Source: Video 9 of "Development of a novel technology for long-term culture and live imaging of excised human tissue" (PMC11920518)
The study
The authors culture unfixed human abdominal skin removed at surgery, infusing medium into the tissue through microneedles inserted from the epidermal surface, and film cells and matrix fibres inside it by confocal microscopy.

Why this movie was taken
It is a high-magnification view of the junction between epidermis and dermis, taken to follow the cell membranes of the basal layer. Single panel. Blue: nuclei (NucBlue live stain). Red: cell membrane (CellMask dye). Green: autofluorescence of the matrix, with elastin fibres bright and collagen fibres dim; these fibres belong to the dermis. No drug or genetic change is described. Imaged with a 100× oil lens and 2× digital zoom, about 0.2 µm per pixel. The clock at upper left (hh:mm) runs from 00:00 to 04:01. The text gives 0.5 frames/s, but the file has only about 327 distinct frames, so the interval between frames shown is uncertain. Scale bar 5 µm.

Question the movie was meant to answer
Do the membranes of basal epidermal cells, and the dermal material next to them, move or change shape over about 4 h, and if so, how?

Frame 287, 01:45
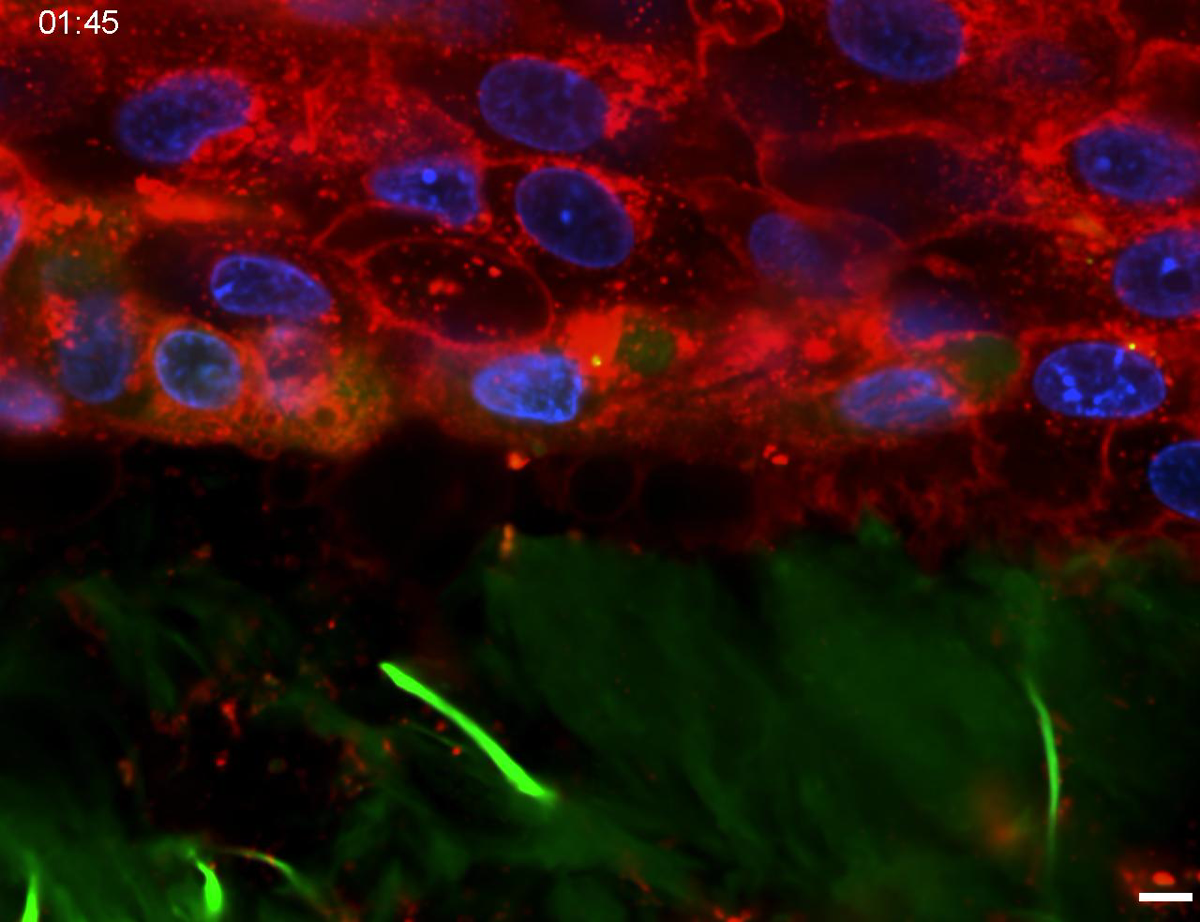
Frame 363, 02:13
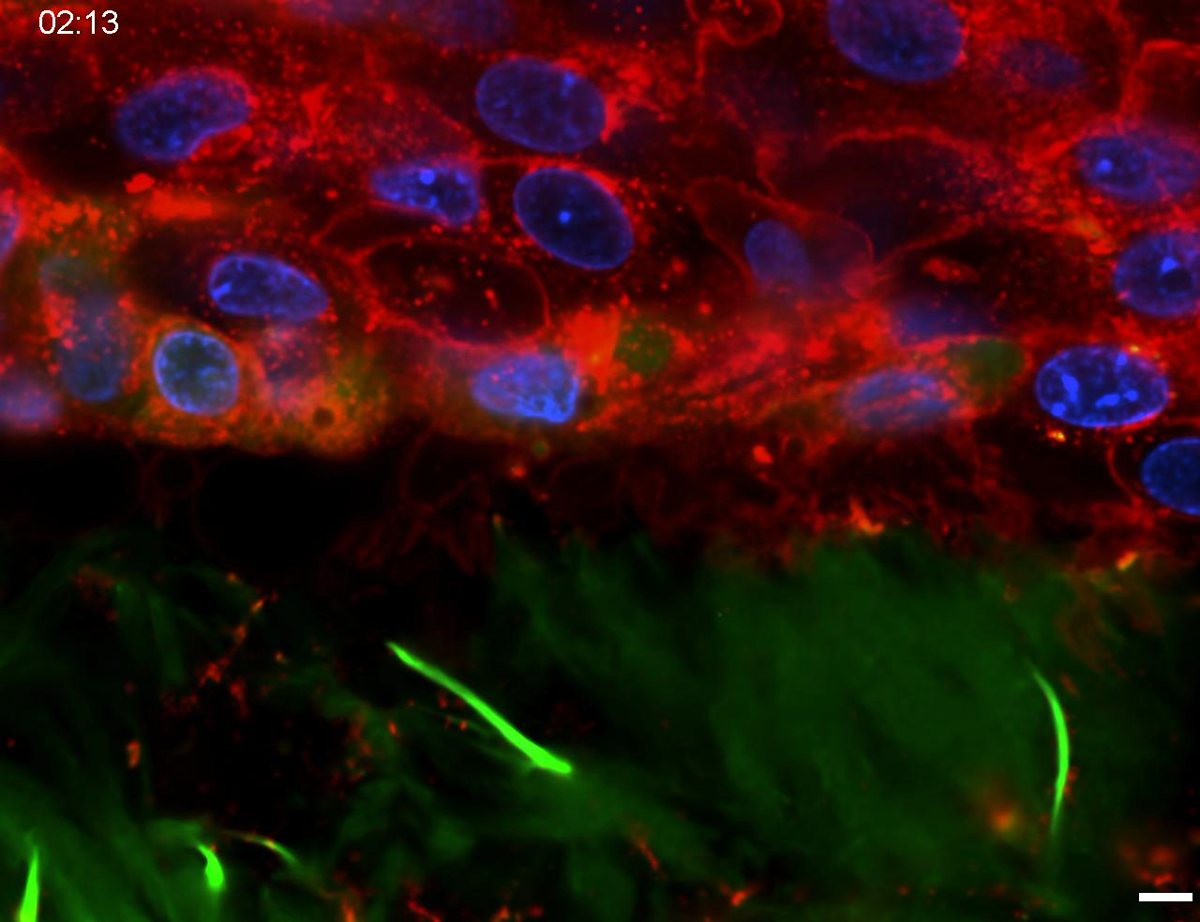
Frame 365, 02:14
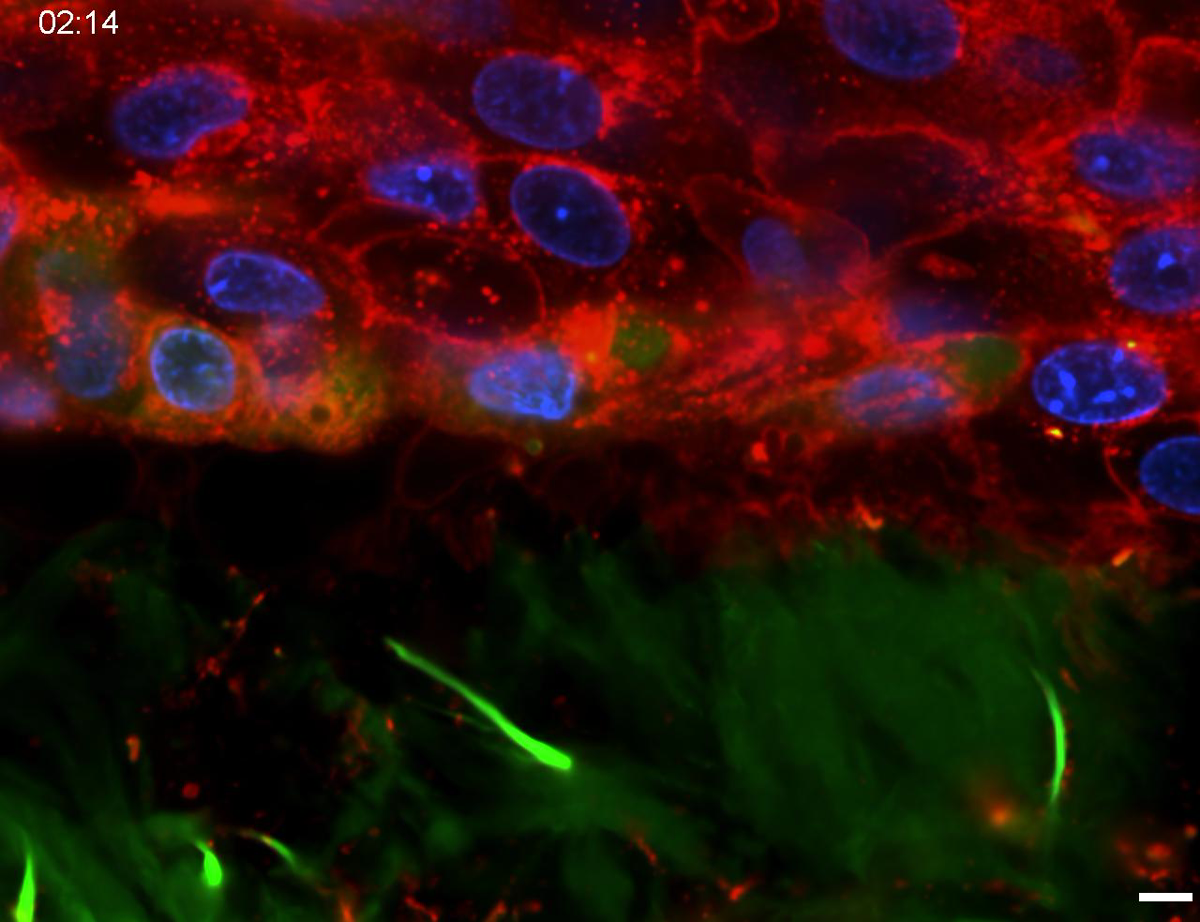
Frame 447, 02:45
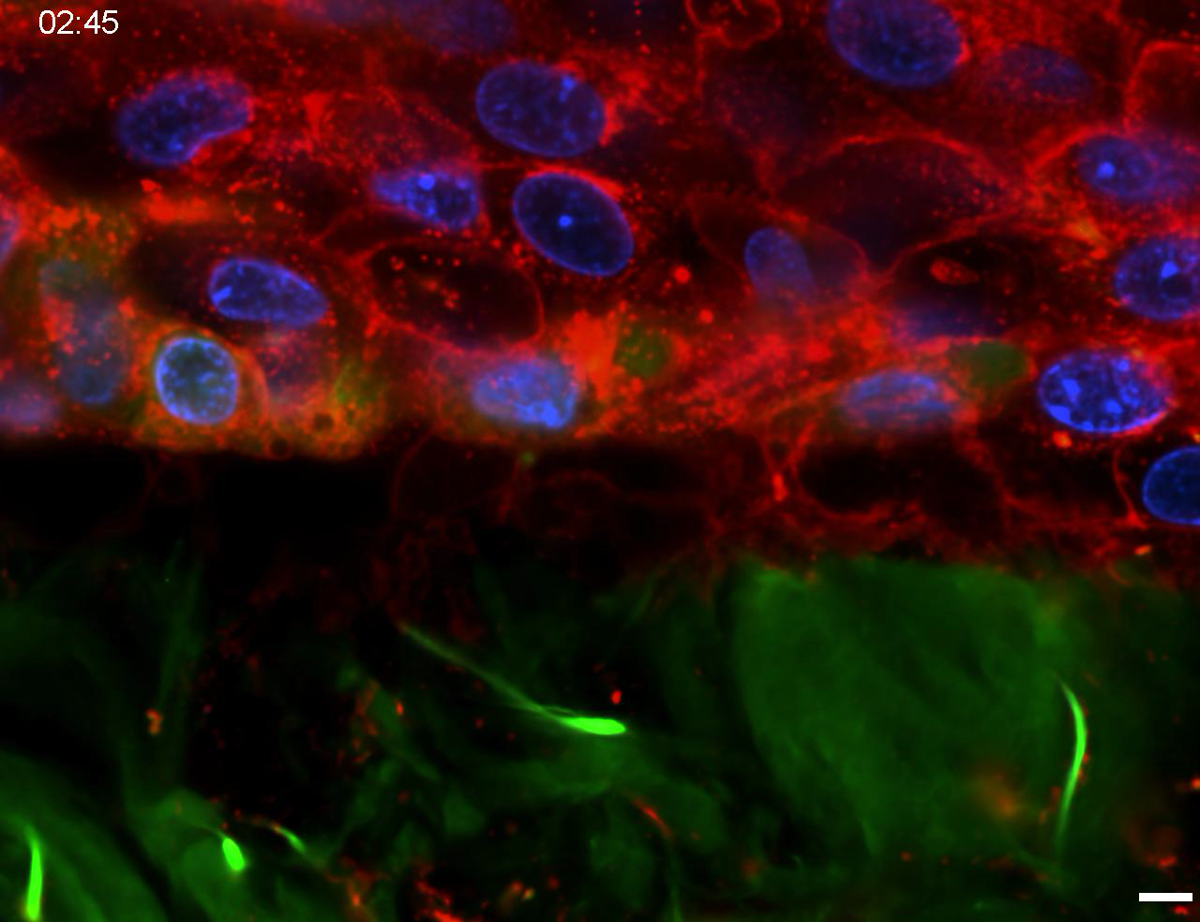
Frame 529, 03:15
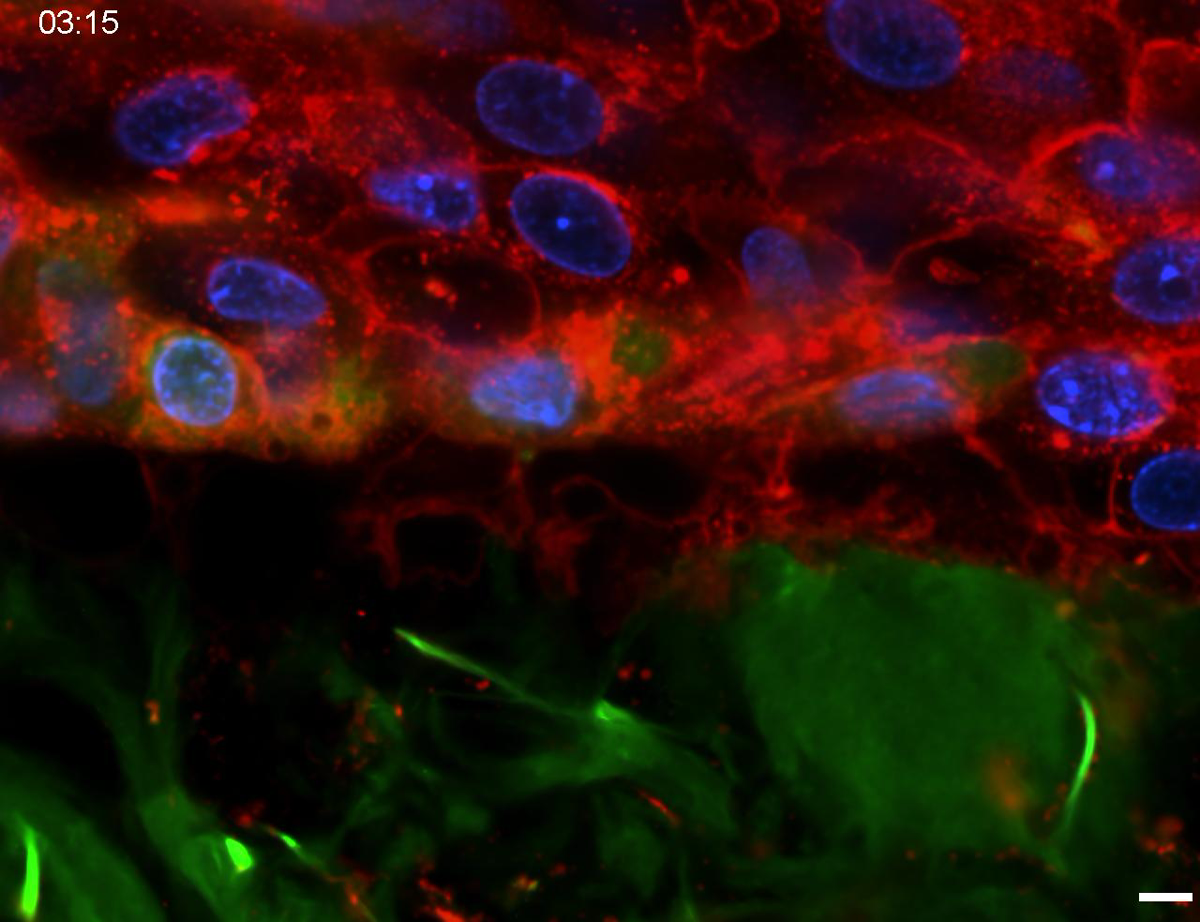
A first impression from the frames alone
Basal membrane forms a dense fine meshwork where it meets collagen and large loose lobes where the gap stays open. Seen: as the bundle comes close, the overlying fringe becomes a bright mesh of small loops along its surface, clearest from 03:12 to 04:01. Beside the bundle, over fluid or loose fibres, the same kind of membrane makes pockets, domes and tongues several micrometres wide. Known: basal keratinocytes can have small serrated foot processes toward the papillary dermis, and matrix contact organises adhesion. Inference: matrix contact may convert exploratory ruffles into many small feet, a possible early stage of re-attachment. Tangential cutting of ordinary serrations could look similar.

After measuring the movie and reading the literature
Late skin-cell membrane mesh not clearly collagen-triggered
In one field of cultured human skin, a fine network of cell membrane appears over one shoulder of a collagen bundle while wider pockets remain beside it, but across the movie the fineness of the network does not follow closeness to collagen.

First, what could not be tested: there is no adhesion marker, depth stack or second suitable field, so re-attachment is untested. The test that could be run, loop size against distance to collagen, came out against the claim.

The question is whether basal keratinocyte undersides take a different form where they meet collagen. Late in the movie a bright network of small membrane loops lies over the left shoulder of the collagen bundle, while rings, a dome and tongues fill the space to its left. This local contrast is real: in frames 523-653 loops average 3.16 µm by area in the mesh and 4.15-5.10 µm beside it, and the mesh is finer in 9 of 10 sampled frames, or nearly all, under five segmentation settings, including ones that admit larger rings. These are serial views of one patch.

It does not extend to a rule. Loop size does not fall near collagen: rho is -0.03 to -0.13 under the five settings, and positive in at most about half of the frames. Elsewhere along the same bundle the evidence is mixed. The right part is as coarse as the gap in one analysis and modestly finer than the lobes in 5-7 of 10 frames in others; the middle is nearer to the mesh.

Timing also gives little support. At frames 251-287 wide pockets lie near or on the bundle, within 1 µm in 18 of 40 columns, when membrane density there is lowest, 0.146 crossings per µm. It reaches 0.272 only at the end. Density also rises in the lobes (0.174 to 0.224) and dome (0.160 to 0.245), though less. Fine strands hang over a dark gap at frames 183-211.

Patterns persist longer in all five boxes, on and off collagen, and the view jumps at frames 181-183 and 363-365, without abruptly creating the mesh. I infer ordinary moving folds that slow down, with texture set by the cell, border and section in view. Local compression or contact could add to this at the shoulder; neither is excluded.

The paper reports extension and retrograde-like flow, not this contrast. Position-dependent basal microprojections are known from fixed human skin (PMC11019137). Five other movies gave no usable repeat. In short, a real local picture carries an unsupported general claim.

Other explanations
1. Collagen contact converts lobes into small feet, early re-attachment (about 15%). For: robust shoulder contrast, largest density gain, growing persistence. Against: no distance rule; wide pockets near or on the bundle at frames 251-287, long before the dense mesh; persistence rises off collagen too. Not run: adhesion markers.
2. Compression of membrane by the rising bundle, without signalling (about 15%). For: the bundle rises, then stalls; shoulder and middle are finest. Against: right bundle stays coarser at similar distance.
3. Oblique cutting of ordinary serrations, or z-drift, as sole cause (about 10%). For: nuclei and fibre sections change through the movie. Against: rings and mesh deform continuously between jumps. One plane cannot separate this.

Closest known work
Nearest: PMC11019137 (opened at matching passages): electron microscopy of fixed human skin, with finger-like cytoplasmic microprojections of basal keratinocytes entering the dermis at the bottom of rete ridges, flat interfaces above papillae, and attenuation with age. Same: small basal projections varying with position. Differs: fixed skin, no time course, no collagen-contact test. Left as new: only a live view of one patch where fine loops and wide lobes lie side by side.
PMC11920518 (source, opened): same movie; extension and flow, not texture.
PMC7760980 (opened at search-word passages): basement-membrane review; nothing on such a mesh in those passages.
PMC10605924 and PMC7407199 (search results only): protrusions into matrix, and lamellipodial flow and adhesion, in other cells.

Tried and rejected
Window-based texture: no distance effect, but no positive control and windows too small for lobes. First watershed: mask lost the large lobes and ranked the visible mesh coarser than the lobes, so discarded. Closed-loop watershed: passes the control but misses the largest rings; repeated under five settings, which kept the null distance result but weakened my earlier statement that the right bundle is as coarse as the gap. My by-eye statement that early pockets sit directly on collagen was narrowed to 18 of 40 columns within 1 µm. Fixed-box crossings: independent check. Duplicates: none among kept frames. Epidermal drift 10-12 px over 4 h, too small to explain the pattern.

